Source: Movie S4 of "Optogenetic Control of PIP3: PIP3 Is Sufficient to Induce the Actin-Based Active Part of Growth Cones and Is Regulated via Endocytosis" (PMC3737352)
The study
The authors built a blue-light PI3K photoswitch, designed to bring PI3K to the plasma membrane where it can make the lipid PIP3, and use it to study PIP3 in cultured developing mouse hippocampal neurons.

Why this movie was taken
It tests local use of the photoswitch. One stage 2 neuron (several neurites tipped by growth cones, no axon yet) expresses the photoswitch and AktPH-mCherry (plasmid #3). AktPH binds PIP3 at the plasma membrane; unbound probe stays in the cytoplasm and also gives signal. Single panel, AktPH-mCherry fluorescence in pseudo-colour (probably blue low, red high; no colour key shown). One frame every 10 s; printed clock in min:s, from -05:00 to 40:10. From 0 min a 405-nm laser (10% power, one pulse every 10 s) is applied to the red-circled area, 20 min per growth cone; the target growth cone is changed at 20 min. The "405nm" label marks illumination. No scale bar visible.

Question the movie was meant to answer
Do AktPH-mCherry signal and neuron shape change when the light is applied to one growth cone and then another, and if so where and when?

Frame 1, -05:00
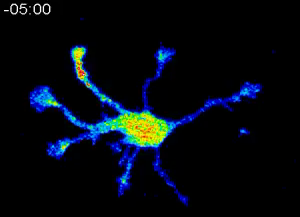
This young hippocampal neuron has not yet chosen an axon. About seven thin neurites, two of them branching from a shared trunk, radiate from the cell body, and most end in a growth cone, the actin-rich motile tip that advances or retracts the neurite. In neurons generally, PI3K at the plasma membrane converts PIP2 to PIP3, which recruits proteins such as Akt and activators of Rac that promote actin assembly, while phosphatases such as PTEN remove it. The experiment asks whether recruiting PI3K to one growth cone at a time raises PIP3 there, and whether that is enough to change its shape.

No light has been applied yet, so this is the resting state. AktPH-mCherry is strong in the cell body, which probably reflects mostly unbound probe in a thick cytoplasm. The neurites are already unequal: one has a compact tip and distal shaft as bright as the cell body or brighter, while the broad, flat growth cones are dim, with more signal at their necks. The bright neurite may hold more endogenous PIP3, but it may simply be thicker, and without a volume marker the two cannot be separated. Changes within each growth cone over time will therefore be more informative than brightness differences between them.

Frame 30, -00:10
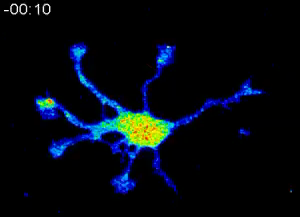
Without any light, the neuron is already remodelling its growth cones, each on its own schedule, as expected of a stage 2 cell. The neurite that was brightest loses most of its distal signal over about four minutes and ends with a small, dim, spread tip. The earlier note's inequality was therefore transient, not a lasting bias toward that neurite. The cell body stays bright, so bleaching cannot explain the loss.

Meanwhile, the larger growth cone on the shared trunk contracts and brightens, peaking about a minute before light, then extends a dim lobe beside its bright core. Its partner shrinks without a matching rise, a neurite beneath the cell body opens a broad growth cone, and its neighbour's tip withdraws slightly.

Brightening during contraction probably reflects, at least partly, thicker cytoplasm holding more unbound AktPH, although a spontaneous PIP3 pulse remains possible. A light response must therefore stand out from these minute-scale swings by its location, timing and persistence.

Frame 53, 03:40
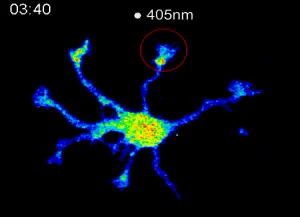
After nearly four minutes of light, the targeted growth cone has no response clearly distinct from the neuron's spontaneous remodelling. It stays dim for the first minute, then narrows and brightens near its base by 01:40. By 03:40 AktPH is concentrated at the neck, behind a re-spread, dim fan. The delay and the neck location fit thicker cytoplasm holding unbound probe at least as well as new PIP3 at the membrane, though a modest PIP3 rise remains possible.

Unlit growth cones do the same. The neighbour on the next neurite brightens over the same minutes as it reshapes into a pointed, forked tip. On the shared trunk, the bright core shifts to the neck and fades as the tip re-spreads, while the growth cone beneath the cell body narrows and brightens, reopens, then partly narrows again. Light-driven PI3K recruitment is often fast in other systems, but here PIP3 may need longer to accumulate against phosphatases; persistence will be the test.

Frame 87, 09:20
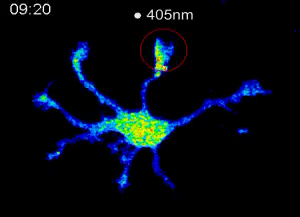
The illuminated growth cone now begins to differ from the others by persistence, the test set earlier, and by size. Its AktPH signal stays high at the neck for over five minutes, then from about 08:20 spreads forward, and by 09:20 it forms a bright band along one side almost to the tip while the other side stays a dim, thinner fan. This fits PIP3 building up as recruited PI3K begins to outpace the phosphatases. The growth cone also covers at least about 1.5 times its area before light, so protrusion is outpacing withdrawal, although the neurite has not clearly lengthened. Cytoplasm pooling in a thickened ridge could still contribute to the signal.

The unlit neighbour is the best comparison: its neck becomes about as bright around 05:30 to 06:30, then fades as the tip narrows and curls, with little change in size. The growth cones on the shared trunk and beneath the cell body become smaller, with only small, brief bright spots; the one beneath the cell body narrows, widens around 07:30 and narrows again. The growth cone on the long neurite enlarges only slightly. A local light effect is therefore more plausible than at 03:40, but not yet secure.

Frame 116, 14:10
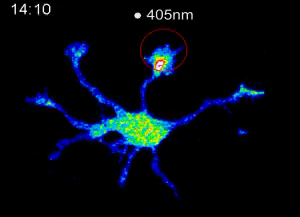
The illuminated growth cone now concentrates AktPH above the cell body and every unlit growth cone, the strongest evidence so far that recruited PI3K is raising PIP3 locally. AktPH fills its central axis by 11:00, forms an intense core near the base from about 12:10, and that core stays when the signal in front of it thins from 13:20. Its own shaft stays dim, so any PIP3 is probably confined by phosphatases and limited diffusion. The core sits where cytoplasm is probably thickest, so pooled or folded membrane may add to it. AktPH-labelled endosomes are another candidate: in a companion movie of the same study, bright round spots gather at the base of a lit growth cone.

Its shape changes too: from a narrow club, it becomes a shorter, rounder growth cone by 14:10, with a thin fan and fine spikes around the core, and it is now clearly larger than before light. Rac-driven actin assembly downstream of PIP3 could do this, but the neurite has not lengthened.

The unlit neighbour brightens from about 10:20 to 11:00 while narrow, then fades as it re-spreads. The growth cone on the long neurite opposite brightens moderately from about 11:50 while still broad, before it collapses to a thin fork at 14:10. Unlit growth cones can therefore brighten with or without narrowing, but neither matches the illuminated one in strength or persistence.

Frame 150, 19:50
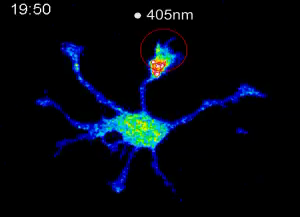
The illuminated growth cone now sustains its AktPH accumulation rather than pulsing, and it keeps growing: by 19:00 it covers more than twice its area before light, while no unlit growth cone enlarges comparably and those on the shared trunk shrink. This strengthens the case for a local, light-driven PIP3 rise that favours protrusion. Its core stays well above the cell body for the whole interval, enlarging by 15:10 to 16:00, then extending forward along one side by 18:00 to 18:50. The core straddles the base, partly beyond the lit edge, so photoswitch or PIP3 spread, endosomes, or thick or folded membrane there probably helps set its position. The shaft stays dim.

Around the core, the fan sends out a lobe, broadens with short spikes, then narrows to a few points by 19:50. The growth cone thus expands without net neurite growth, so local PIP3 is not visibly enough to drive elongation within 20 minutes.

The unlit neighbour forms a bright neck spot at 16:00 and keeps weaker, fluctuating spots until about 19:00, never matching the illuminated core. On the long neurite, a bright packet leaves the growth cone's neck around 14:40 and creeps toward the cell body until about 16:40, perhaps membrane or an endosome carried back. The cell body fades slowly, then drops abruptly between 19:00 and 19:20, as does an isolated fragment nearby; this points to bleaching plus a focus or illumination change, not probe drained into the growth cone.

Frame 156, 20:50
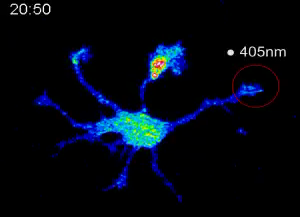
The first growth cone keeps its AktPH accumulation through the first 40 seconds after the light moves away at about 20:10. Its forward extension of strong signal withdraws and the core becomes smaller toward the base, but only within the range of its earlier fluctuations, and it stays brighter than the cell body. Loss of PIP3 after PI3K recruitment stops would be expected, but it is too early to see it: in other systems, cryptochrome-type blue-light switches release over minutes, so lingering PI3K could sustain the core. So could endosomes or pooled or folded membrane.

Meanwhile its fan opens from a few points into a broad, dim, lobed sheet, making the growth cone about as large as at any time so far. This spreading probably thins the cytoplasm, so part of the fading may be geometric. Protrusion clearly does not stop when the light leaves.

The newly lit growth cone, on the long neurite, stays small and dim, with only a thin, slightly brighter streak at 20:50. That is no response yet, which is not surprising less than a minute after its light came on. The unlit neighbour bends and shows another neck spot.

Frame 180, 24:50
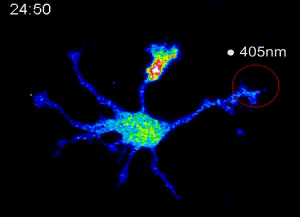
The first growth cone keeps its AktPH accumulation almost five minutes after losing its light. Its core strengthens by 21:30 to 22:10, remains well above the cell body, and by 24:50 sends a strong band forward along one side of the fan. The growth cone also stays more than twice its area before light. Slow photoswitch release, PIP3 feedback onto endogenous PI3K or slow phosphatase removal could sustain PIP3; endosomes or trapped or folded membrane would also persist. In a companion neuron of the same study, the F-actin rise in a lit growth cone collapses about four to six minutes after the light moves, so this persistence is not a shared feature of every response. Light dependence is not yet shown here by reversal. The fan still remodels, narrowing with a side process around 22:30 to 23:30, then re-spreading.

The newly lit growth cone shows no AktPH accumulation, but from 23:30 it opens from a compact tip into small lobes, then spiky branches, while the side process on its shaft just outside the light widens by 24:50. This may be early actin remodelling, but unlit tips change comparably. The unlit neighbour's neck spot peaks at 21:30 and fades, and the growth cone beneath the cell body loses its thin extension.

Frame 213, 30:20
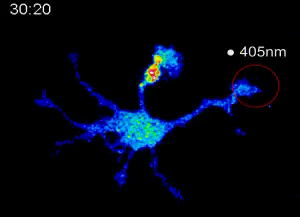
The newly lit growth cone is changing shape before it shows any large AktPH accumulation. Its spiky branches give way to a compact tip by 26:40, then to a small fan that persists from 27:40, consistent with PI3K-driven Rac and actin assembly. AktPH forms a modest spot at its neck, which sits farther forward inside the fan at 29:20 but is gone by 30:20, leaving a diffuse, slightly raised signal. The change is near the lit area, but the unlit growth cone beneath the cell body also fans out around 27:40 before narrowing, so spontaneous remodelling remains possible. The neurite has not clearly lengthened.

The first growth cone, ten minutes without light, still holds AktPH above the cell body, so persistence continues. Its strong forward band lasts until 29:20, then shortens as a broad, thin fan opens. The cell body also dims late, probably from bleaching or focus, so this is not yet clear PIP3 decay.

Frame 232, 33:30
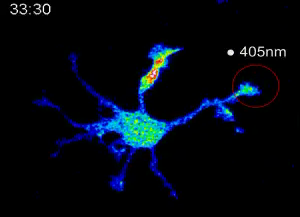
The newly lit growth cone is now starting to accumulate AktPH, about 12 minutes after its light came on. That is later than in the first growth cone, whose neck brightened by 01:40 and stayed bright from about 04:00, so the two tips differ in how readily PIP3 builds up, or this rise is not light-driven. Its fan stays broad and dim until 31:20, then contracts. AktPH brightens in a band at the neck by 32:30, peaks there near 33:00 slightly above the cell body, and by 33:30 has shifted into the growth cone's centre. This fits a modest PIP3 rise, but contraction also thickens cytoplasm, so persistence must again decide.

The side process just outside the light widens from a thin spike into a small growth cone-like tip with its own bright spot. PIP3 or active photoswitch may have spread there, or it may be sprouting spontaneously.

The first growth cone keeps its core 13 minutes after losing light. As its fan collapses into a club, strong signal fills it nearly to the tip by 33:00, then it re-spreads with a spike. The cell body recovers only slightly from its dip around 30:00 and remains at a little over half its starting level, so gradual bleaching continues beneath the short-term swings. The first growth cone's signal persists against that fading background.

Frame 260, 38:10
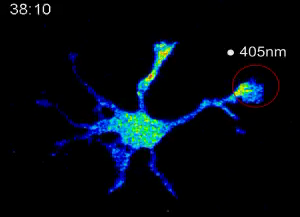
The newly lit growth cone now builds a stronger AktPH accumulation, after the rise at 33:30 failed the persistence test. That signal spreads out and is gone by 35:50 as the growth cone opens into a broad, dim fan, larger than when its light came on. By 36:40 a new core forms at its base, brighter than the cell body, and at 38:10 it is still there, somewhat weaker, although the fan has re-spread widely. Contraction alone therefore explains it less well, and a local PIP3 rise becomes more likely, though a thick base could still hold unbound probe. The neurite has gained little length.

Just outside the light, the side process collapses and its bright spot moves to its root by 34:10. A thin process re-extends from there by 34:30, while the spot stays bright until about 36:00. Retraction probably packed membrane and cytoplasm there.

The first growth cone's bright area starts to shrink from about 34:40, some 14 minutes after losing light, halves by 36:40 and is small by 38:10 as the growth cone narrows. This is its clearest decline, and may be slow PIP3 removal.

Beneath the cell body, the unlit neurite's tip narrows, while from about 37:10 its root flares into a broad sheet that reaches partway along the shaft by 38:10. This resembles the start of an actin wave, a growth cone-like swelling that in cultured hippocampal neurons emerges at the neurite base and travels to the tip (PMC5741660), so the whole neuron is still remodelling without light.

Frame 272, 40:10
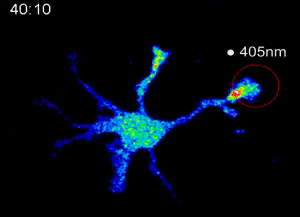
The second illuminated growth cone now reaches its strongest AktPH accumulation, about 19 minutes into its light, making a local PIP3 rise the better explanation. The core intensifies by 38:50 and peaks around 39:10 as the fan collapses into two lobes, so compaction probably adds to it. Yet it stays far above the cell body at 40:10 as a small fan re-forms, and the growth cone covers at least 1.5 times the area it had when its light came on. Like the first growth cone's core, it sits at the base, near the lit edge. The side process outside the light shortens to a stub, and the neurite does not lengthen.

The first growth cone keeps fading, to near cell-body level by 39:50, then partly brightens at its tip. It has also shrunk to about half its largest area, leaving a thin shaft with a small tip, so both AktPH and size are returning toward their state before light. The cell body hardly changes, and the two growth cones diverge, arguing against a purely global change. PIP3 may thus have decayed slowly there.

The sheet beneath the cell body spreads outward along its unlit neurite, briefly brightens near the root around 39:10, and by 40:10 thickens the neurite almost to its tip without lengthening it, as expected of an actin wave. Without a volume marker, membrane folding and thickness remain unexcluded; light appears to promote accumulation and growth cone enlargement locally, not visible elongation.

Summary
This unpolarised hippocampal neuron constantly remodels its growth cones, and AktPH-mCherry reports membrane PIP3 on top of unbound probe. Before light (-05:00 to 0), growth cones brighten, contract and spread independently within minutes, so thickness or spontaneous PIP3 pulses affect the signal. In the first illuminated growth cone, AktPH rises at the neck within four minutes, becomes distinctly persistent from about 08:20 to 09:20 and stays above the cell body until the light moves at about 20:10. The growth cone more than doubles its area by 19:00 without clear neurite lengthening. Its core persists until about 34:30, then fades while the growth cone shrinks to about half its largest area.

The second illuminated growth cone reshapes from 23:30, brightens transiently around 33:00, and builds a strong core from 36:40 that peaks near 39:10 as it enlarges. PI3K recruited to the membrane probably makes PIP3 faster than phosphatases remove it, while downstream Rac and actin could drive the enlargement. Recruitment, Rac and actin were not imaged here, but in a companion movie of the same study, F-actin rises in each lit growth cone and falls again in the first within about six minutes of its light moving.

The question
Yes for signal and growth cone size, no for neurite length. AktPH rises strongly and lastingly in each growth cone after it is lit, and not comparably in unlit ones: compare -05:00 with 09:20 and 20:50 for the first, and 20:50 and 30:20 with 40:10 for the second. Both cores sit near the base, extending toward or past the lit edge. Enlargement follows the light in order: the first growth cone grows during its illumination and the second during its own, while the first shrinks late. Sequential targeting in one cell supports a local light effect. However, the delays differ (minutes for the first, 12 to 16 for the second), the first core outlasts its light by about 14 minutes before fading, and unlit growth cones also remodel. Without a volume marker or light-only control, PIP3 as the cause remains probable, not proven.

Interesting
First, several unlit growth cones, including the initially brightest neurite and those on the shared trunk, become thin and dim. Most late dimming is probably imaging loss: the cell body falls to about half, and an isolated fragment outside the cell fades by about 40%. The shared-trunk growth cones do shrink during the first illumination, so competition for resources stays possible at low confidence. Repeat with a volume marker and unlit cells.

Second, the first core fades as the second strengthens. The fading starts about two minutes before the second's lasting core appears at 36:40, so that core cannot have triggered it; slow PIP3 removal or coincidence is likelier than competition. Confidence is low. Compare decay with and without a second target, imaging the photoswitch too.

Third, the bright base of each lit growth cone shifts toward the cell body, the first by 30:20 and the second by 40:10. Membrane and endosomes may collect there: bright round spots gather at the base of a lit growth cone in a companion movie, and here a bright packet moves back from an unlit growth cone (14:40 to 16:40). The shift is fairly certain, its cause is not. Image endosome and membrane markers with actin, and test PI3K inhibition.

